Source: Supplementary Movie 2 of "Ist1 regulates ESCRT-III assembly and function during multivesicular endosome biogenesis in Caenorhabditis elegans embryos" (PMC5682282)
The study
The authors use the oocyte-to-embryo transition in the C. elegans germline, when the set of plasma membrane proteins changes, to study how membrane proteins are sorted into multivesicular endosomes and what the ESCRT machinery does in this. They combine live imaging, electron microscopy and depletion of single ESCRT subunits.

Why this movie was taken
It is part of the basic description of cargo trafficking, in animals for which no depletion is stated; a companion movie shows Vps32-depleted animals. Living transgenic animals were filmed by time-lapse confocal microscopy through ovulation and early embryo development. Green is GFP::Cav1 (caveolin-1, a membrane protein used as cargo); red is mCherry::His58 (histone H2B, marking chromatin). For live imaging, animals were immobilised with polystyrene beads on an agarose pad under a coverslip. There is a single two-colour view, 208 frames, with no printed clock or scale bar; frame interval and pixel size are not given.

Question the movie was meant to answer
Where is GFP::Cav1 in the oocyte and the early embryo, and do its distribution and brightness change over this period?

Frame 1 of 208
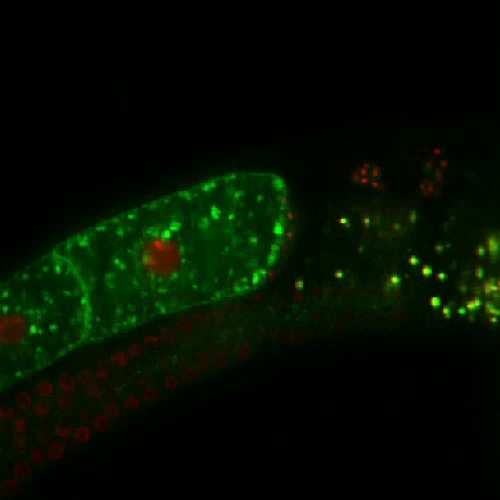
The proximal arm of the hermaphrodite gonad works as an assembly line: germ cells leave the distal syncytium, enlarge into oocytes in single file, then mature, are ovulated into the spermatheca, fertilised and passed to the uterus. In other work, MSP from sperm triggers maturation. Transgenic caveolin-1 is known from oocyte vesicles that include cortical granules, exocytosed around anaphase I, then endocytosed and degraded in lysosomes before the first mitosis. Endogenously tagged CAV-1 shows no obvious enrichment in oocyte vesicles and is gone by meiosis II (PMC7520124), so the reporter's expression level may matter. The movie asks when and where GFP::Cav1 takes these steps when nothing is depleted.

For now, the most proximal oocyte is still waiting in meiotic prophase. Its nucleus is large and round, with mCherry::His58 in the nucleoplasm and brighter patches near the edge that are probably condensed bivalents, so the envelope seems intact. The oocyte holds Cav1 in many bodies, some beside the nucleus and many lining the cortex, and on its plasma membrane, including the border with the next oocyte. Small histone spots against its leading end are probably sperm in the spermatheca, so ovulation has not begun. Alongside, the distal germ nuclei form chromatin rings amid much weaker Cav1. Spots beyond the oocyte that shine in both channels are probably autofluorescent gut granules, not cargo.

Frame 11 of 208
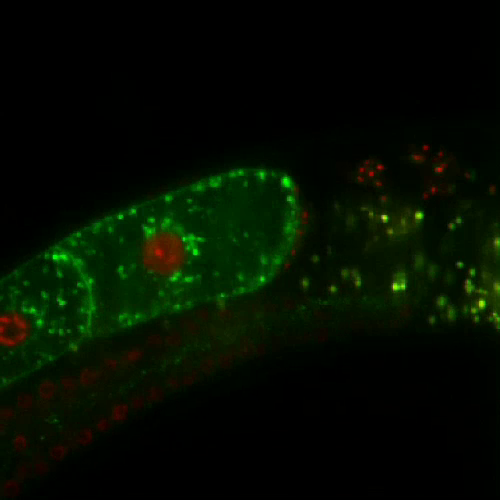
The most proximal oocyte is still held in prophase, but its Cav1 bodies are being redistributed. The group that sat mainly on one side of the nucleus now partly surrounds it, with new clusters on the side facing the spermatheca, while the cytoplasm between nucleus and leading end loses most of its bodies. The trend builds over several frames, although the focal plane also shifts (the next oocyte's nucleus now shows its chromatin more clearly), so some bodies may simply have left the plane. Perinuclear gathering could reflect dynein-driven transport along microtubules, but neither is labelled here.

Cav1 still lines the cortex as discrete bodies and marks the plasma membrane, so there is no sign of mass exocytosis. The nucleus stays round, filled with mCherry::His58 and roughly in place; its bright patches vary in number, as expected of bivalents passing through focus. The probable sperm remain outside the oocyte's leading end, so ovulation has not started.

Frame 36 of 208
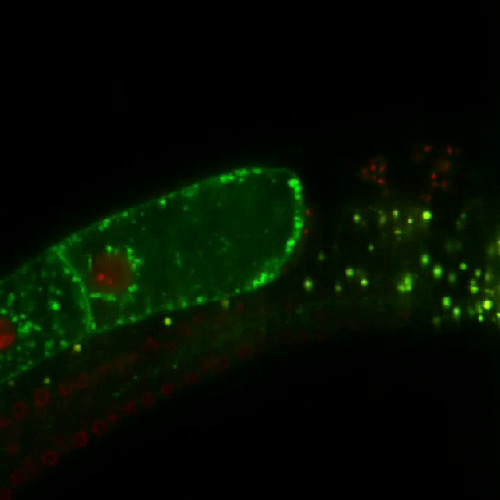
The most proximal oocyte is now maturing: its nucleus has travelled steadily away from the spermatheca, almost to the border with the next oocyte. In other work this migration depends on microtubules and kinesin-1 and precedes ovulation. By the end, nucleoplasmic mCherry::His58 is dimmer and its edge less sharp, while a few bright chromatin spots persist. This probably marks the start of envelope breakdown, with free histone leaking into the cytoplasm, although a focus change could contribute.

Cav1 bodies have left much of the interior, remaining as a dense cortical row and a cluster beside the nucleus, which trails on its spermathecal side before spreading around it. The loss persists while the next oocyte keeps scattered bodies, so the earlier suggestion of a focal shift alone now looks less likely. Delivery to the cortex would position Cav1 for later exocytosis, but the cortical bodies remain discrete, so mass release is not visible. The probable sperm still lie outside the leading end; ovulation has not begun.

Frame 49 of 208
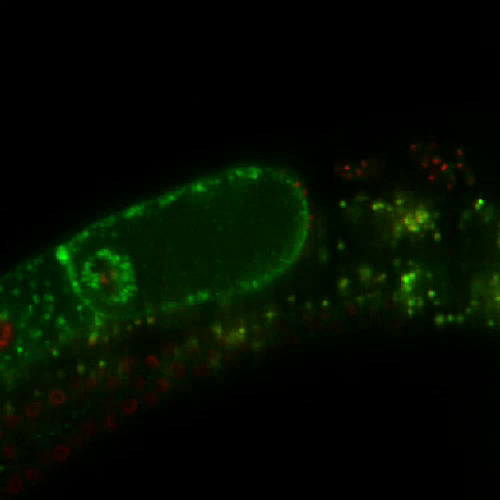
The most proximal oocyte is completing nuclear envelope breakdown. Its nucleoplasmic mCherry::His58 fades to near the cytoplasmic level, leaving a few chromatin clumps, probably bivalents, that end close together. The next oocyte's nucleus stays bright, so bleaching or a global focus change is unlikely to explain this, and the earlier reading of breakdown is strengthened.

Cav1 bodies go from a partial shell to a complete, thickened ring that extends into the former nuclear space, as expected once the envelope no longer excludes organelles. Microtubules reorganising around the chromosomes for the meiotic spindle probably gather them. The rest of the interior is almost cleared, so Cav1 is now split between this ring and the cortex.

The oocyte also rounds at both ends, bulging toward its neighbour, which fits the cortical rearrangement known to precede ovulation. Cortical Cav1 looks more continuous at the end, but movement of the surrounding tissue may blur it, so exocytosis cannot be inferred. The probable sperm still lie outside the leading end; ovulation has not begun.

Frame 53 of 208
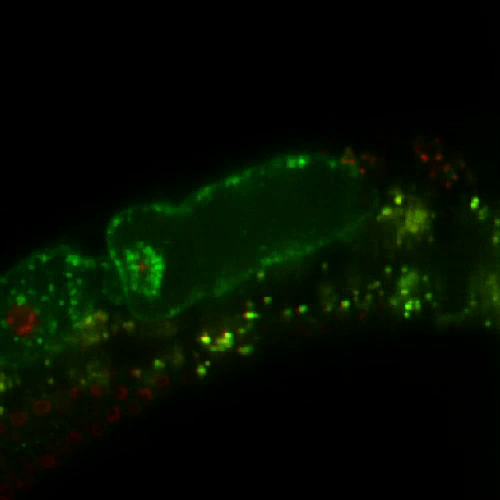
The oocyte is being ovulated. Within a single frame step its leading end squeezes to a narrow neck and pushes in among the probable sperm; the waist then shifts rearward until well over half the cell lies beyond it, slowing toward the end. The waist probably marks the distal spermathecal opening, which gonadal sheath contractions are known to pull over the oocyte. The rear still bulges behind it, so entry is incomplete. Fertilisation cannot be judged here.

The oocyte has also pulled away from its neighbour, which keeps the bright Cav1 patch from their shared corner, an intact nucleus and scattered Cav1 bodies.

Inside, the Cav1 ring collapses into an oblong, tightly packed cluster around chromatin now compacted to one small spot. This fits chromosomes gathering as the acentrosomal meiotic spindle assembles, with Cav1 bodies crowding around it, though tubulin is unlabelled. Cortical Cav1 remains in discrete bodies despite the deformation, so entry itself triggers no visible mass exocytosis.

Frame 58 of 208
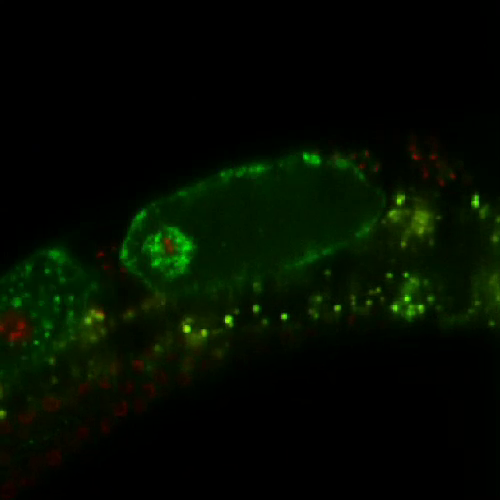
Ovulation appears to be finishing: the waist slides back over the last of the oocyte, its trailing bulge shrinks to a nub, and by the end the cell is a nearly smooth ovoid. The spermatheca has therefore probably enclosed it. The next oocyte, still with an intact nucleus and scattered Cav1 bodies, now lies across a clear gap. Small histone spots appear abruptly behind the trailing end; these are probably sperm, which would place them at both ends of the oocyte, although a focus change could also reveal them. Sperm entry itself is not resolved.

The perichromosomal Cav1 cluster moves forward with the trailing end and rounds up, so its oblong shape earlier probably owed something to deformation of the cell. Its chromatin is now a small elongated clump rather than a single dot, consistent with bivalents in the forming meiosis I spindle. Cortical Cav1 persists as bright discrete patches and the interior stays clear, so enclosure has not visibly triggered exocytosis.

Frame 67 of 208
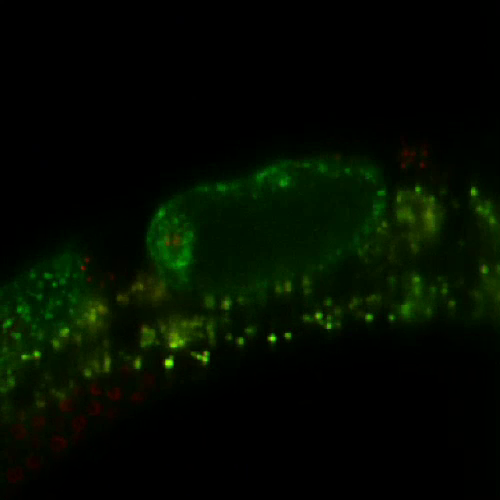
The oocyte's chromosomes are now ordered, most likely on the meiosis I spindle. The single chromatin clump resolves into two short parallel bars lying side by side, and their spacing does not visibly grow afterwards. They are probably aligned bivalents rather than sets separating in anaphase, though without labelled tubulin the spindle axis, and so early anaphase, remains uncertain.

As the bars appear, the surrounding Cav1 cluster loosens and dims, and its bodies spread into the gap between it and the cortex at the trailing end. This fits release of perichromosomal bodies toward the surface, where cortical granules are known to dock before exocytosis. However, the neighbour's nucleus also fades, so a focus change contributes.

Cortical Cav1 breaks from bright patches into smaller, dimmer spots but is not lost, so mass exocytosis is still not evident. The cell shortens and dents on its outer side, perhaps squeezed by the spermatheca; exit into the uterus is not seen.

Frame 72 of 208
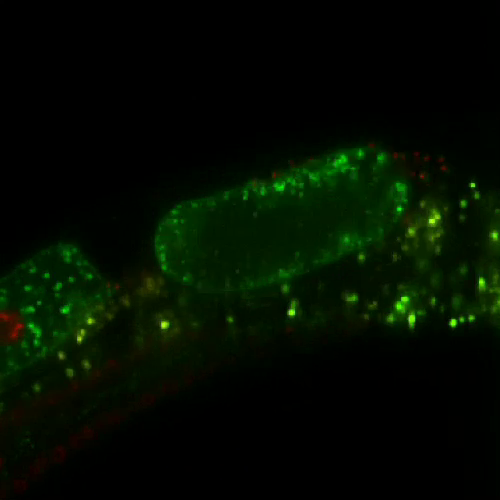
The oocyte is still in the spermatheca with its cortical Cav1 store unspent. Small histone spots, probably sperm, now lie along its outer side as well as ahead of its leading end, which supports enclosure, and the cell shifts slightly forward as its outer dent smooths out. Spermathecal squeezing could do both; exit into the uterus is not seen.

The perichromosomal Cav1 cluster and its chromatin disappear from view within two frames, leaving small bodies along the trailing cortex. The next oocyte's nucleus comes into view as they go, so the focal plane has moved and probably left the spindle region. The loss is therefore not evidence of dispersal or anaphase, and the earlier suggestion that bodies were being released toward the surface is weakened.

In this plane, cortical Cav1 is again in bright, discrete bodies, several deep on the outer side toward the leading end. The dimming noted earlier was thus probably largely focal, and mass exocytosis has not visibly begun.

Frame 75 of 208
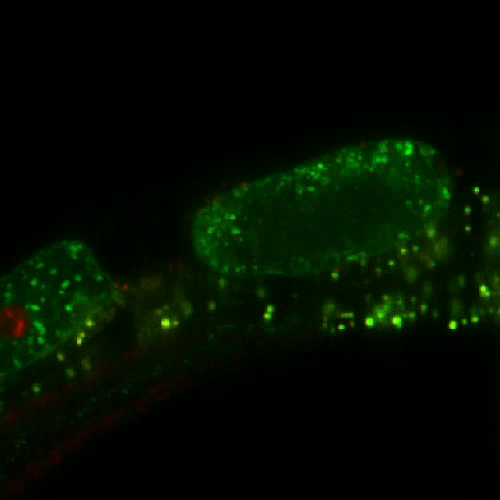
The ovulated cell is now being pushed through the spermatheca toward the uterus. Both ends advance by a similar distance, roughly a sixth of its length, starting slowly and then faster, so the whole cell is moving rather than stretching. The next oocyte hardly moves, which rules out a shift of the whole animal. Contraction of the spermatheca probably drives this. The probable sperm fit that reading: most of those ahead of the leading end disappear from view, while others now lie along the outer side and around the trailing end, as if the cell were sliding past them. No constriction by the spermatheca-uterine valve is seen, so exit cannot be placed exactly.

Cav1 bodies are still discrete and abundant, so transit has not visibly triggered mass exocytosis. More bodies appear several deep at the trailing end, but no chromatin appears with them; rolling of the cell or a section grazing the cortex could explain this better than inward transport. The next oocyte keeps an intact nucleus and scattered Cav1 bodies.

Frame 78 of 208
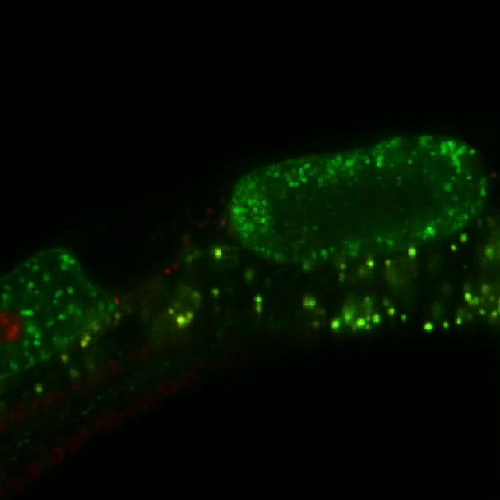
The fertilisation-stage cell is still being expelled toward the uterus, but more slowly. It advances by about a seventh of its length, with the biggest step first, and keeps its length, so it travels as a unit. Many gut granules alongside slide the opposite way, which suggests that it displaces neighbouring tissue as the spermatheca squeezes. Histone spots, probably sperm, now gather behind its trailing end with a few strung back toward the next oocyte, as if left in the emptying spermatheca; one stays just ahead of the leading end. A shallow dent forms on the outer side, possibly where the spermatheca-uterine valve grips, but being one-sided it does not establish exit.

Cav1 bodies form a denser cap at the trailing end, where the spindle was last seen. No chromatin is visible, so this may be the edge of the perichromosomal cluster or a grazing view of the cortex. Discrete cortical bodies and the clear interior persist, so mass exocytosis has not visibly begun.

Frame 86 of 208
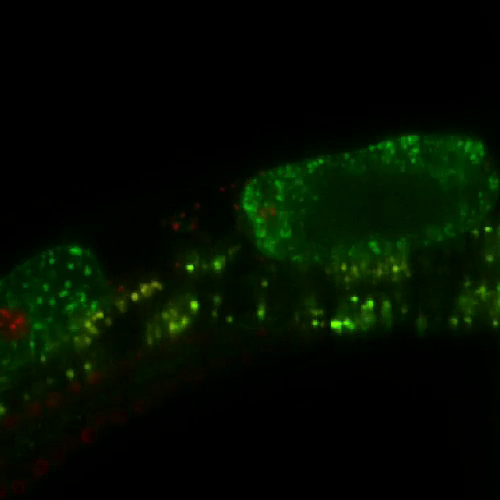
The cell's forward movement has nearly stopped: it gains only about a twentieth of its length and keeps its shape, so the strongest push seems over. Sperm-like histone spots stay clustered behind it, probably in the emptied spermatheca, which favours arrival in the uterus, although no valve closure is visible.

Chromatin reappears as a few dim clumps just inside the trailing end, amid the Cav1 cap, and is most likely the maternal meiotic chromosomes. The gut granules and the next oocyte's nucleus change appearance at the same moment, so a shift in focal plane probably revealed it. This supports reading at least part of the cap as perichromosomal bodies, and confirms that the earlier loss of chromatin was focal. The clumps are too blurred to distinguish metaphase from anaphase.

Cav1 bodies around the chromatin look looser at the end, leaving small gaps, but focus could explain this. Discrete Cav1 bodies persist along the cortex, so mass exocytosis is still not evident.

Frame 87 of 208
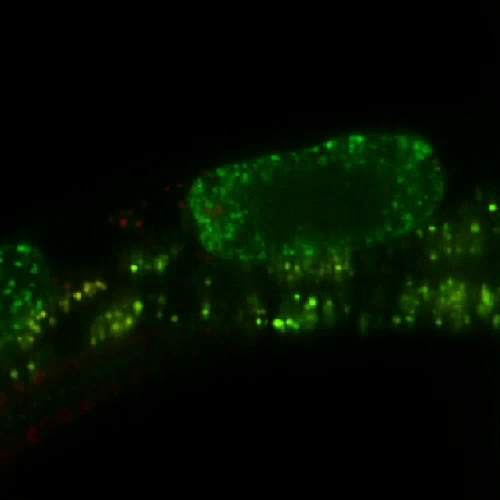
The newly ovulated cell has essentially come to rest, and its Cav1 store is still unspent. The cell, the next oocyte, the sperm-like spots and the gut granules are all displaced together by nearly the same amount, so the field was re-centred and this is not renewed expulsion.

The maternal chromatin stays just inside the trailing end as the same dim, blurred clumps, with no resolvable separation into two sets, so meiotic stage still cannot be read. Cav1 bodies around it look finer and more scattered, but this is one frame step and a slight focus change could produce it, so release toward the surface is not established.

The leading end, now wholly in view, is smoothly rounded and carries discrete Cav1 bodies at and beneath its cortex. The store therefore lines both ends of the cell around a cleared interior. If exocytosis follows anaphase I onset, as in other work, these bodies are probably still awaiting that signal.

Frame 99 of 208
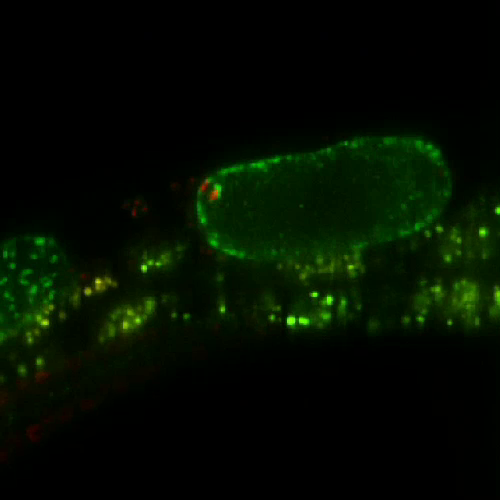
The embryo is entering anaphase I, and its Cav1 store is probably beginning to fuse with the plasma membrane. The maternal chromatin first resolves into short bars parallel to the trailing cortex, then moves to that cortex and becomes a rosette of about five or six spots, as expected of six bivalents. It ends as two separated sets, one at the cortex and one deeper. This fits spindle translocation and rotation before segregation toward the first polar body, and strengthens the earlier reading of the bars as aligned bivalents.

Cav1 bodies thin out gradually around the chromosomes and along both ends; as the sets separate, Cav1 sharpens into an almost continuous rim, with some brighter patches. The next oocyte keeps its discrete bodies, so a focus shift or bleaching alone is unlikely to explain this, though docked granules could still contribute. One bright Cav1 patch remains beside the inner chromosome set; its identity is unclear. Cytoplasmic Cav1 puncta are sparse, so substantial re-endocytosis is not yet evident.

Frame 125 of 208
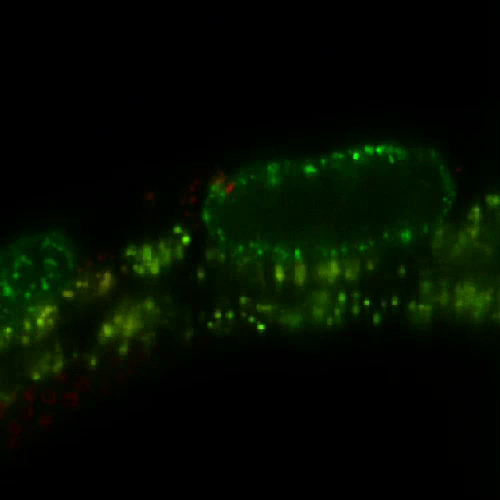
The embryo releases its Cav1 store onto the surface, then takes it back inside. First the remaining cortical patches vanish into a thin, smooth, continuous Cav1 rim, while the next oocyte keeps its discrete bodies. This strongly supports mass exocytosis during anaphase I and makes merely docked granules unlikely. The membrane kinks inward beside the chromosomes, probably as polar body extrusion begins. One chromatin set then lies just outside the rim, most likely as the first polar body, while the other stays inside and opens into a rosette, as expected of meiosis II chromosomes seen end-on.

Cav1 puncta next appear at and beneath the membrane, grow brighter and coarser, and increase as the rim fades to fragments. This reciprocal change fits endocytosis into early endosomes that probably fuse; in other work it is clathrin-dependent, and ubiquitin marks Cav1 for degradation. Most puncta remain peripheral, and degradation is not yet evident.

Late in the interval (frames 120–121) the inner rosette gives way to two short parallel chromatin bars, a bright inner one and a fainter one nearer the cortex, with the first polar body separate beside them. This most likely is anaphase II, the second segregation, although focal drift makes the outer bar faint and extrusion is not seen.

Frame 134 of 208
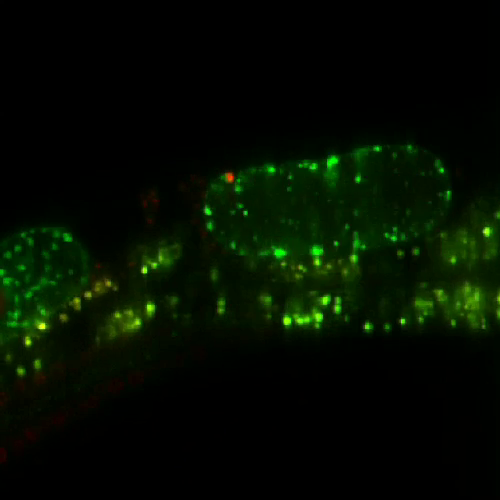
The embryo's Cav1 is concentrating into fewer, larger endosomes, and these are beginning to stream toward the polar-body end. The fine dots along the cortex become coarser, well-separated bright bodies while the rim between them stays thin and faint, which fits early endosomes fusing as the last surface Cav1 is internalised. Bodies along both long sides drift steadily toward the trailing end, the clearest by about 5 pixels, or 2% of embryo length, per frame, and the leading quarter loses Cav1 as the middle gains it. In other work, cortical actomyosin flows this way when the zygote starts to polarise, so the flow probably carries them; myosin is unlabelled.

A few puncta also appear deeper in the trailing end before many more are seen through the cytoplasm. That last increase is abrupt and coincides with a change in the gut granules, so a focal shift probably exaggerates it. Total Cav1 does not fall, so net degradation is not yet evident; sorting into intralumenal vesicles cannot be resolved here.

The compact chromatin spot at the trailing cortex is a polar body: it lies at the embryo's edge, enclosed at first in its own ring of Cav1-bearing membrane. The chromosomes kept inside leave the focal plane. The next oocyte keeps its scattered Cav1 bodies.

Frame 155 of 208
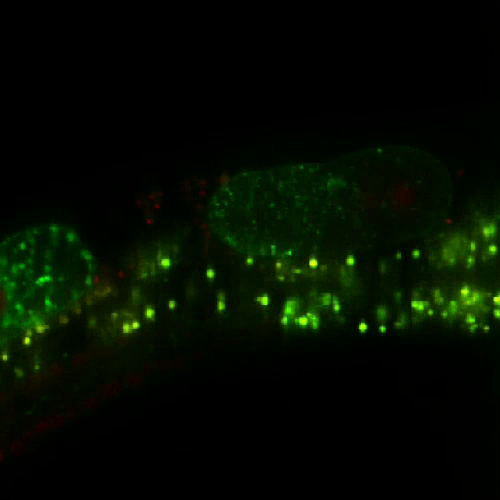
The fertilised embryo has finished meiosis, is polarising, and is now destroying its Cav1. A pronucleus refilled with mCherry::His58 swells near the leading end, and a fainter one appears inside the trailing half. The latter moves slowly, then quickly, until a faint nucleus, probably the same one, lies almost beside its partner. This fits the maternal pronucleus migrating to the paternal one, making the leading end posterior and the polar-body end anterior.

The Cav1 bodies keep streaming anteriorly along both sides and pile up at mid-embryo, leaving the posterior half nearly empty. Single bodies can be followed through this move, so transport, probably by anterior actomyosin flow cued by the sperm centrosome, explains much of the asymmetry, although posterior loss could add to it. They stop near a dent on the outer side that had been shallow before and is now more marked, possibly the pseudocleavage furrow.

The anterior bodies then become finer and dimmer. Cav1 signal across the embryo falls by about 40% while the next oocyte stays constant. This favours lysosomal degradation over bleaching or focus, although acid quenching of GFP could contribute. The polar body remains a compact spot at the anterior cortex.

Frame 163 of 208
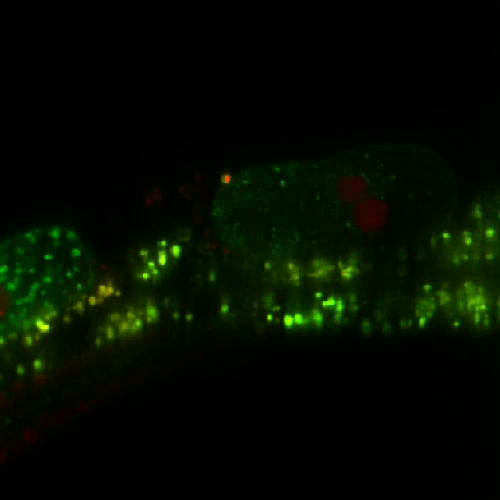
The zygote's pronuclei have met and are beginning to centre and turn together. Two nuclei filled with mCherry::His58 become distinct in the posterior half, confirming the faint one as the second pronucleus; their sharpening coincides with a change in the gut granules, so it is partly focal. They stay side by side along the anterior–posterior axis, then quickly close their narrow gap and move anteriorly while their shared axis tilts obliquely. In other work, dynein pulling on astral microtubules centres and rotates the pronuclear–centrosome complex to align the first spindle; centrosomes are unlabelled here. Both pronuclei still look round, so envelope breakdown has not visibly begun.

Anterior Cav1 bodies become fewer and dimmer. The abrupt drop comes with the focal change, but the signal stays low while the next oocyte remains bright, so degradation before mitosis is still the best reading. The polar body shines in both channels. Bleed-through from histone is unlikely, because the pronuclei are darker than the cytoplasm in the Cav1 channel; Cav1 sealed inside it may instead escape this clearance, although autofluorescence is possible. The mid-embryo dent becomes shallower, as expected if the pseudocleavage furrow is relaxing.

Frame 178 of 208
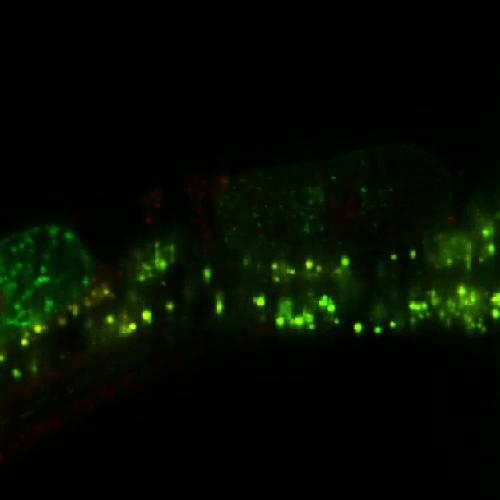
The zygote has centred and turned its pronuclei and is probably entering its first mitosis. The pair moves to mid-embryo while its shared axis swings from oblique to nearly perpendicular to the anterior–posterior axis. Because centrosomes normally sit at the junction between the pronuclei, this would align the future spindle lengthwise.

Once the pair is centred, nucleoplasmic mCherry::His58 fades steadily and the boundaries blur. It stays low when the gut granules briefly regain their earlier appearance, so focus alone is an unlikely cause; envelope breakdown with free histone escaping is more likely. A later focal shift hides much of the chromatin, and no metaphase plate is resolved.

The remaining Cav1 puncta, small and dim, gather on the anterior and posterior flanks of the pronuclei from the time the pair turns, and stay there. Dynein may be collecting surviving endosomes or lysosomes around the centrosomes; late sharpening is partly focal. Cav1 elsewhere is faint while the next oocyte stays bright, supporting degradation largely before division. The mid-embryo dent persists, so the earlier suggestion of furrow relaxation is weakened. A second histone spot with little Cav1 comes into view beside the polar body; it may be the other polar body, although sperm lie nearby.

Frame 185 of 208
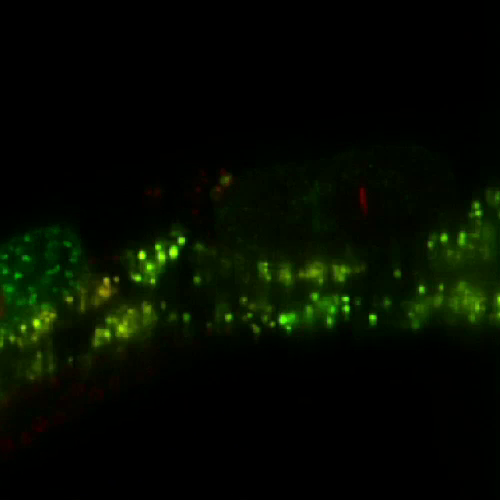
The zygote has reached metaphase of its first mitosis. The diffuse mCherry::His58 left after envelope breakdown gives way to a narrow chromatin bar, which sharpens and brightens into a straight plate nearly perpendicular to the anterior–posterior axis. The bar first appears while the gut granules look as they did at frame 178, so focus alone cannot explain it, although a later focal shift helps sharpen it. Microtubules probably hold the maternal and paternal chromosomes together on a lengthwise spindle, as the earlier pronuclear rotation predicted. The plate lies somewhat posterior of mid-embryo; in other work, stronger posterior cortical pulling displaces the spindle this way. The chromosomes have not separated.

Cav1 puncta still flank the forming plate, then almost vanish except for a faint anterior haze. That last drop accompanies the focal shift, so it is not clear evidence of new degradation. The next oocyte retains bright bodies, however, which still favours Cav1 clearance largely before division.

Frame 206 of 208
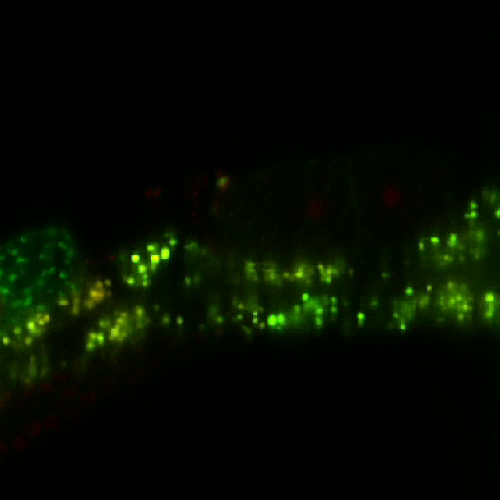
The zygote completes its first mitotic segregation, cleaves, and begins rebuilding two daughter nuclei. The metaphase plate splits into two parallel chromatin sets that move rapidly toward opposite poles within about three frames, then stop; kinetochore and spindle-pulling forces probably separate them. Each set then changes from a compact bar to a larger, dimmer, rounder body, consistent with chromosome decondensation and envelope reassembly. The nuclei also settle about a sixth closer together than at greatest separation.

A thin line of residual Cav1 forms between them, faint on the outer side at frame 195 and reaching across most of the imaged width one frame later, without a matching focal change. It then stays in place to the end of the interval, about half again as bright as the cytoplasm beside it. This is most likely the new cleavage membrane, so the furrow has ingressed in this plane. It lies at about 0.6 of the embryo's length, as expected for a larger anterior AB and smaller posterior P1 cell; final abscission cannot be seen.

A few weak Cav1 puncta appear during separation, mainly anteriorly, then almost vanish with a focal shift. The next oocyte retains bright bodies, supporting Cav1 clearance largely before division, with only traces lasting into anaphase. The polar body still shines in both channels, with the second histone spot seen beside it at times; both vary with focus.

